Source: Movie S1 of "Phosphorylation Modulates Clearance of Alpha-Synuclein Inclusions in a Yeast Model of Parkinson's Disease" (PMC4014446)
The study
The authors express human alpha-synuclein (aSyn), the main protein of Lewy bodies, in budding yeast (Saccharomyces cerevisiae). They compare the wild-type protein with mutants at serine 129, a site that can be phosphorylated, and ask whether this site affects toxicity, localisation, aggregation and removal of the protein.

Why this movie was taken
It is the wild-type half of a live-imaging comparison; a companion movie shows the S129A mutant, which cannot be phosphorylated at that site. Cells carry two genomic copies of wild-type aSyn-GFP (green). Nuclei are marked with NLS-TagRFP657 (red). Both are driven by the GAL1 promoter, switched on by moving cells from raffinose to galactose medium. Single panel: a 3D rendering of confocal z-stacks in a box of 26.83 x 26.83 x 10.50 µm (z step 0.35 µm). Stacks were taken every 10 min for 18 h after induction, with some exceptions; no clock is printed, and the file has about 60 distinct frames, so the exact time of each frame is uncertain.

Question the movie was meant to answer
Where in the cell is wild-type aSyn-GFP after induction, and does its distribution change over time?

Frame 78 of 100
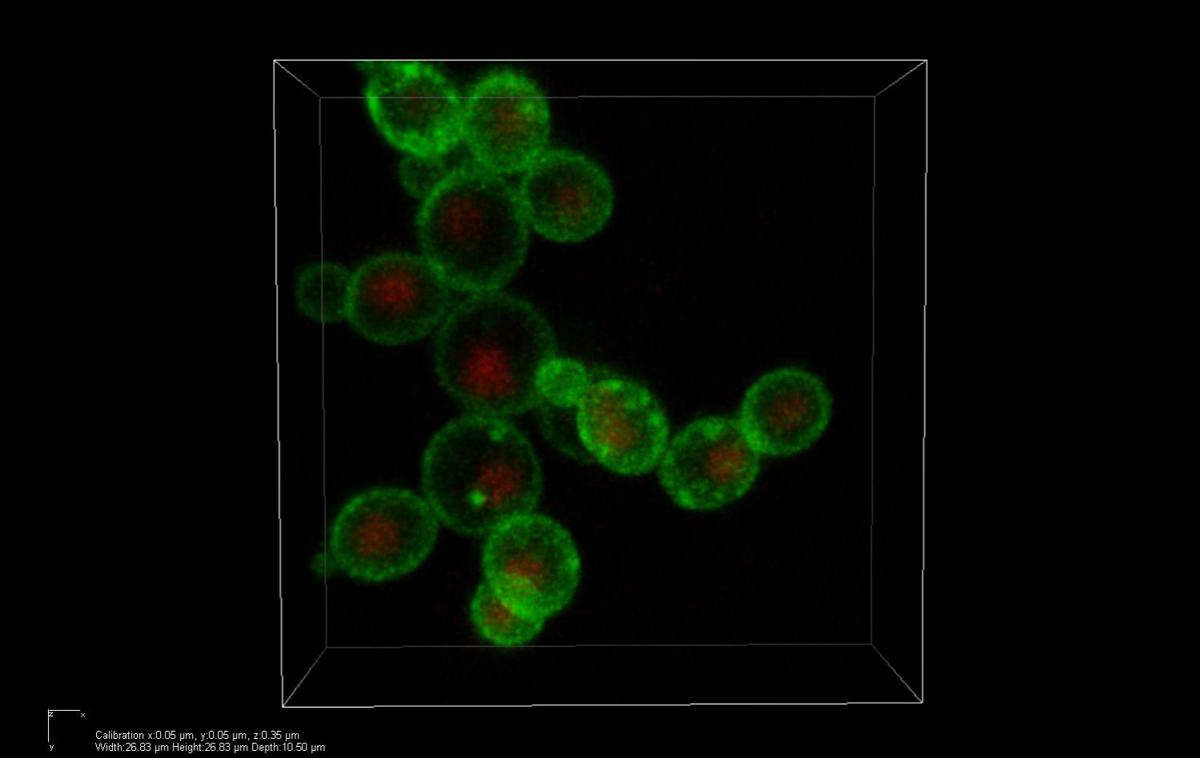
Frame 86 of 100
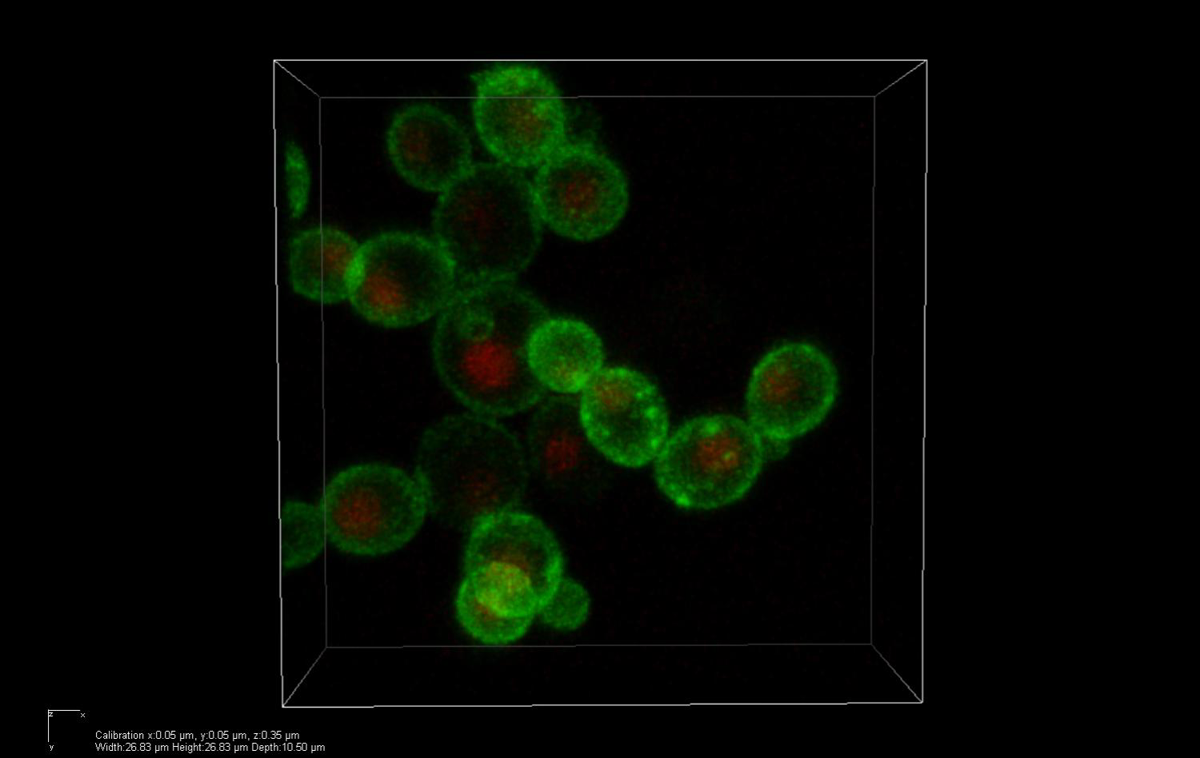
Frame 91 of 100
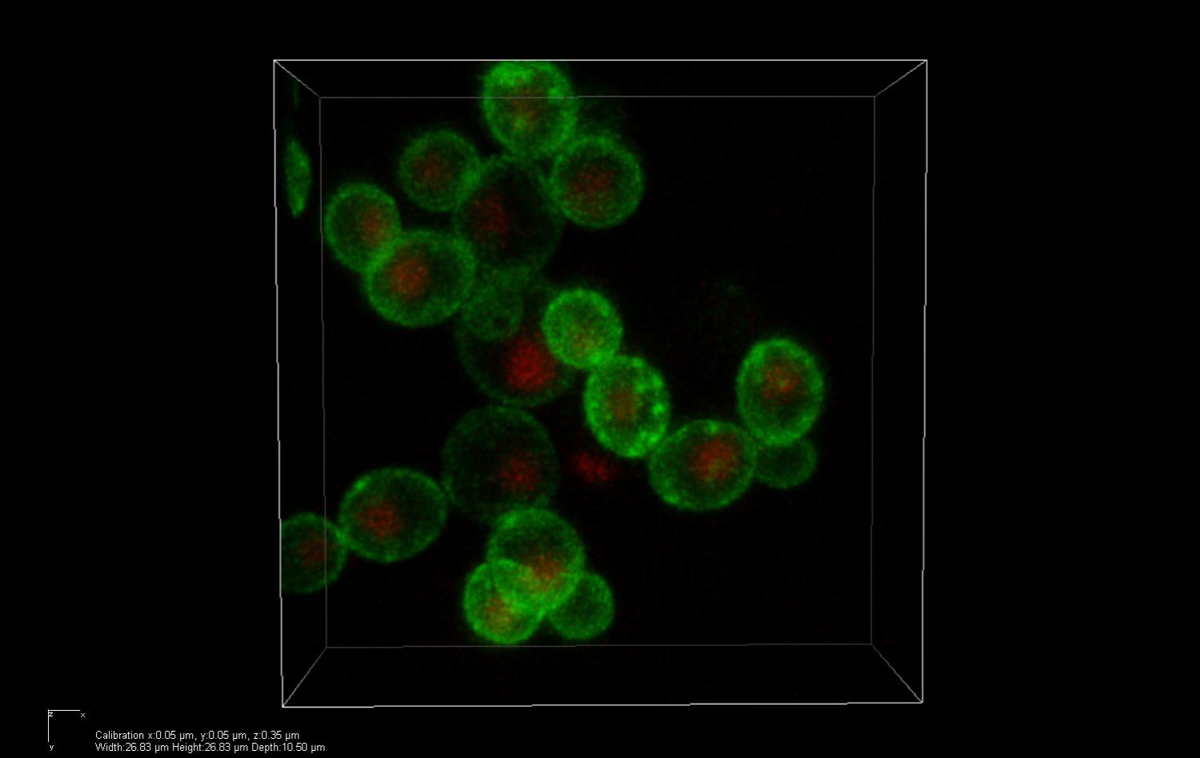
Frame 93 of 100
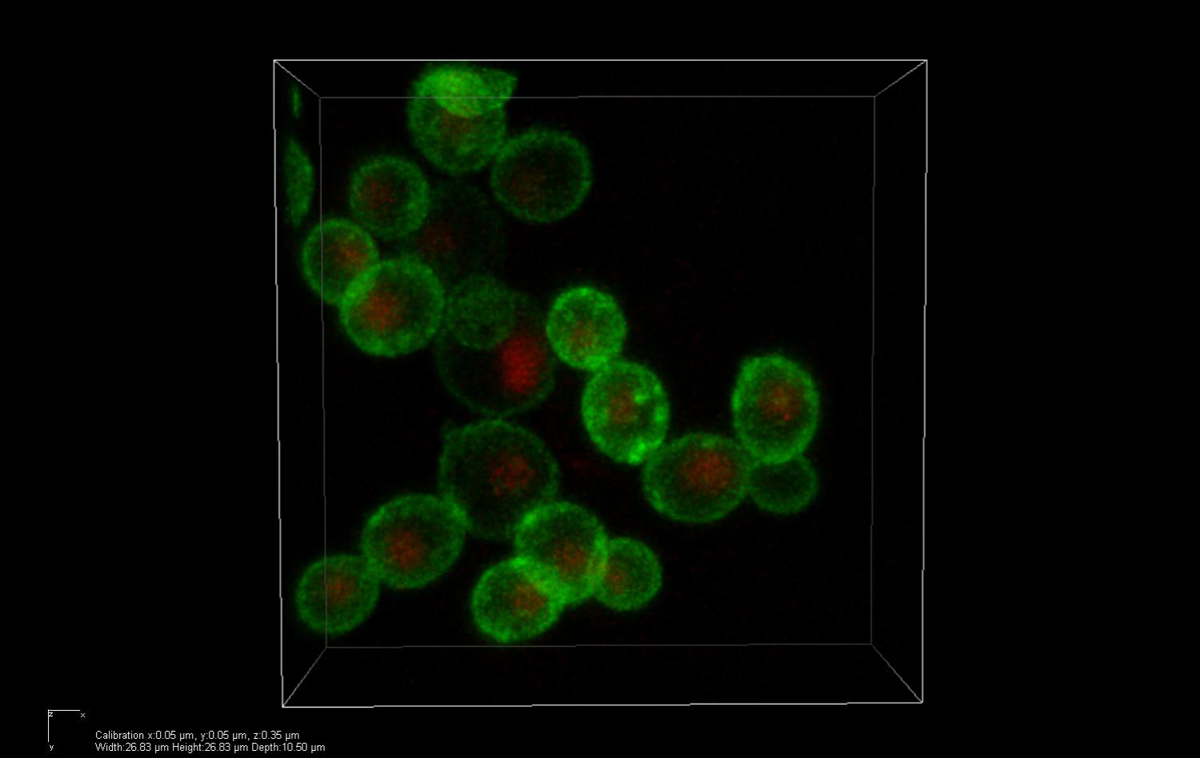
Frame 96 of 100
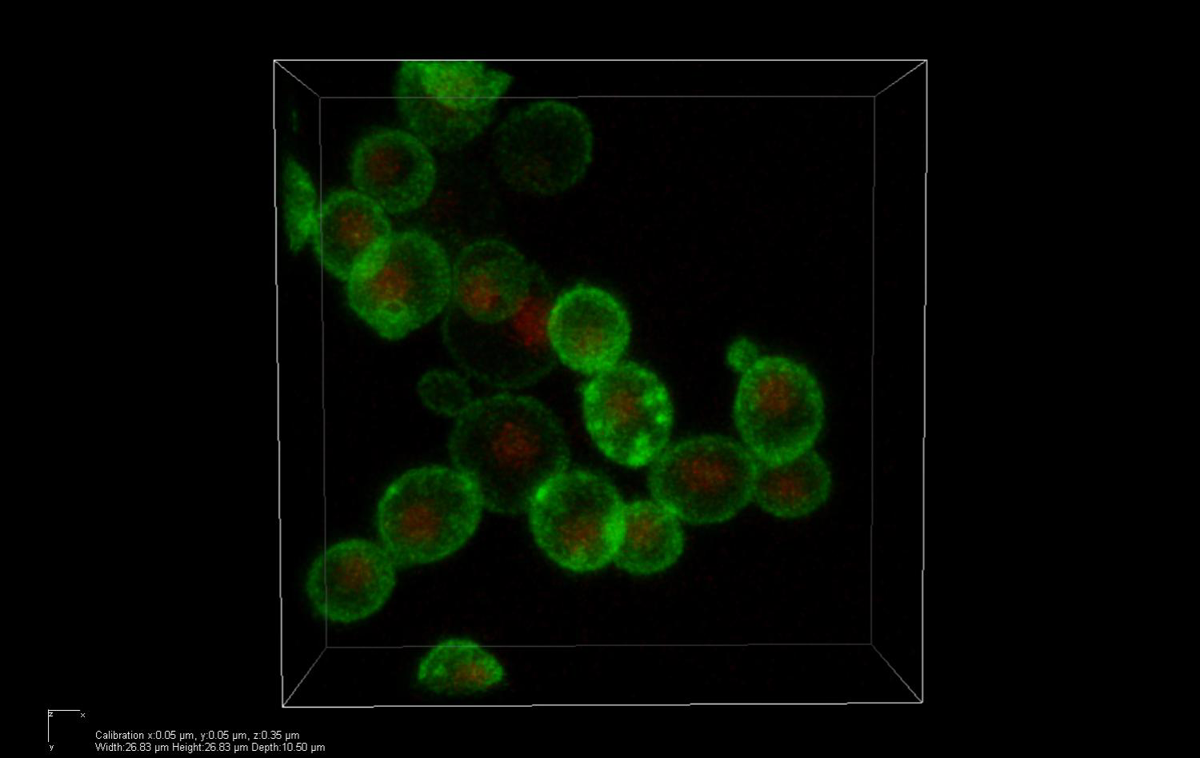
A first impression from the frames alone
A focus-laden mother loses her inner focus and becomes a clean, dim-rimmed cell that buds again. Seen: the bright mother has a strong focus beside her nucleus at frame 78, still visible but weaker at frames 80-82. It is absent at frames 93 and 96, when her outline and NLS patch are visible again, and a small bud appears at her edge. Her rim in frames 93-98 is also far dimmer than in frames 55-61. Inference: the focus may have dispersed or been cleared in a living, dividing cell, perhaps with part of her membrane pool, which would make these foci reversible rather than terminal. She drifted in depth in between, so the loss was not followed continuously.

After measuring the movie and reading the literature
Synuclein spot vanishes while cell shifts in depth
In one wild-type yeast mother cell a bright alpha-synuclein spot disappears, but it does so while the cell slips partly out of the imaged depth, so this movie cannot show that it was cleared, although a neighbour that stayed in depth and another movie of the same paper show spots fading in wild-type cells.

This is one event in one cell, and the test that would settle it, a search of the raw planes, cannot be run on a rendered movie. The first reader saw a wild-type mother lose her bright alpha-synuclein spot and bud again, and suggested that such spots are reversible. The description is largely right; the conclusion is not shown by this cell.

The spot is genuine. It lies beside the nucleus in frames 77-83, at nearly the same place as a spot in 55-61. It is gone at 85 and not seen at 93-98. Pasting it back at nuclear-scaled strength gives 67-69 at frames 93-96, where 4-8 is measured. A bud grows at the cell's shoulder from 93-94.

The cell was also shifting in depth. Her nuclear signal falls threefold by frame 85 and recovers to two thirds, while four of four neighbouring nuclei do not fall this way. Several of her other spots go in the single largest scene jump, 77 to 78. The spot vanishes when the nucleus is faintest. Depth therefore probably sets the timing, and much of the rim dimming.

Several measurements go against depth as the full answer. At 93-96 nucleus and rim are back to the level of 78-80 without the spot. The rim-to-nucleus ratio, similar at 77 and 93-96, scatters between 0.6 and 1.7 elsewhere, and in a second cell leaving the stack it fell from 0.72 to 0.12, so it is not a reliable gauge of depth. And of two neighbours that clearly held spots near the nucleus, one (R) lost them between frames 83 and 98 while its nuclear signal stayed at 55-78; the other kept them. I put true loss in the mother at about 55%. Why it would be lost, by delivery to the vacuole, dispersal or dilution, is untested here.

The idea is already in the source paper. Movie S3 shows a wild-type cell losing spots while budding, one of three other movies opened; Figure 9B prints three wild-type series in which focus signal fades, read as traffic to the vacuole. Figure 7, the figure of this experiment, does not mention this cell. Figure 5 shows clearance after shut-off. A later single-cell study, PMC6484782, proposes that inclusions dissolve below a concentration threshold. What is left as new is a further, weaker example. A side note: Movie S4 is captioned wild type but looks like the S129A cell of Figure 9B.

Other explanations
1) True focus loss in a living cell (about 55%; compatible with a depth shift). For: paste-in test; neighbour R, 1 of 2 spot-bearing neighbours, loses spots with NLS held at 55-78; Movie S3 and the WT rows of Fig 9B. Against: no continuous view, NLS only about 2/3 of its earlier value, and C, the other spot-bearing neighbour, keeps its spots.
2) Focus in unsampled planes (about 35%). For: NLS history. Against: nucleus and rim visible at 93-96.
3) Focus hidden under the overlapping lower neighbours (about 10%): that edge is covered, but the earlier focus position was searched.
4) Loss of membrane pool along with the focus (about 15%): rim/NLS is similar at 77-78 and 93-96, but the ratio is shown unreliable by a check, so this is weakened, not excluded.
5) Dilution into buds or GFP bleaching for the 55-64 fall in rim/NLS: untested and outside the claimed window.
6) Whole-movie bleaching of the nuclear marker (under 5%): neighbours steady. GFP bleaching was not separately tested.
7) Wrong identity across 77->78 or 90->91 (about 7%): size, neighbours and focus position agree across 77/78.

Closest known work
PMC4014446 (opened; source, nearest): Fig 9B and Movie S3 show WT aSyn-GFP foci fading in live cells, with no glucose shut-off stated. Same protein; differs by the Jen1 marker and continuous view. Left as new: only another, less well followed example.
PMC6484782 (opened, passages): single-cell microfluidics; A53T inclusions vanish 495 min after galactose removal, and inclusions are proposed to dissolve passively below a concentration threshold. Differs: A53T, promoter off.
PMC4496687 (opened, passages; review): yeast clear aggregates and regrow after GAL1 shut-off, mainly by the vacuolar route; A30P aggregation is transient. Differs: promoter off.
PMC11795301, PMC6326672: seen as search openings only.

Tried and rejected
Automatic ring tracking drifted onto wrong cells before 77 and at 91-99; replaced by hand anchors with local refinement. The frame-75 fit in a check was wrong and reset by hand in a check. Maximum green inside the cell at 93-99 (94-193) came from overlapping neighbours; replaced by an inner-cell spot filter. Two arguments for depth were dropped as proofs: a constant rim/NLS ratio (it fell sixfold in the second cell leaving the stack) and the interior/rim ratio (back to 0.44 at frame 88). Frame 99 of a check was not used: the LL mark had moved onto another cell.

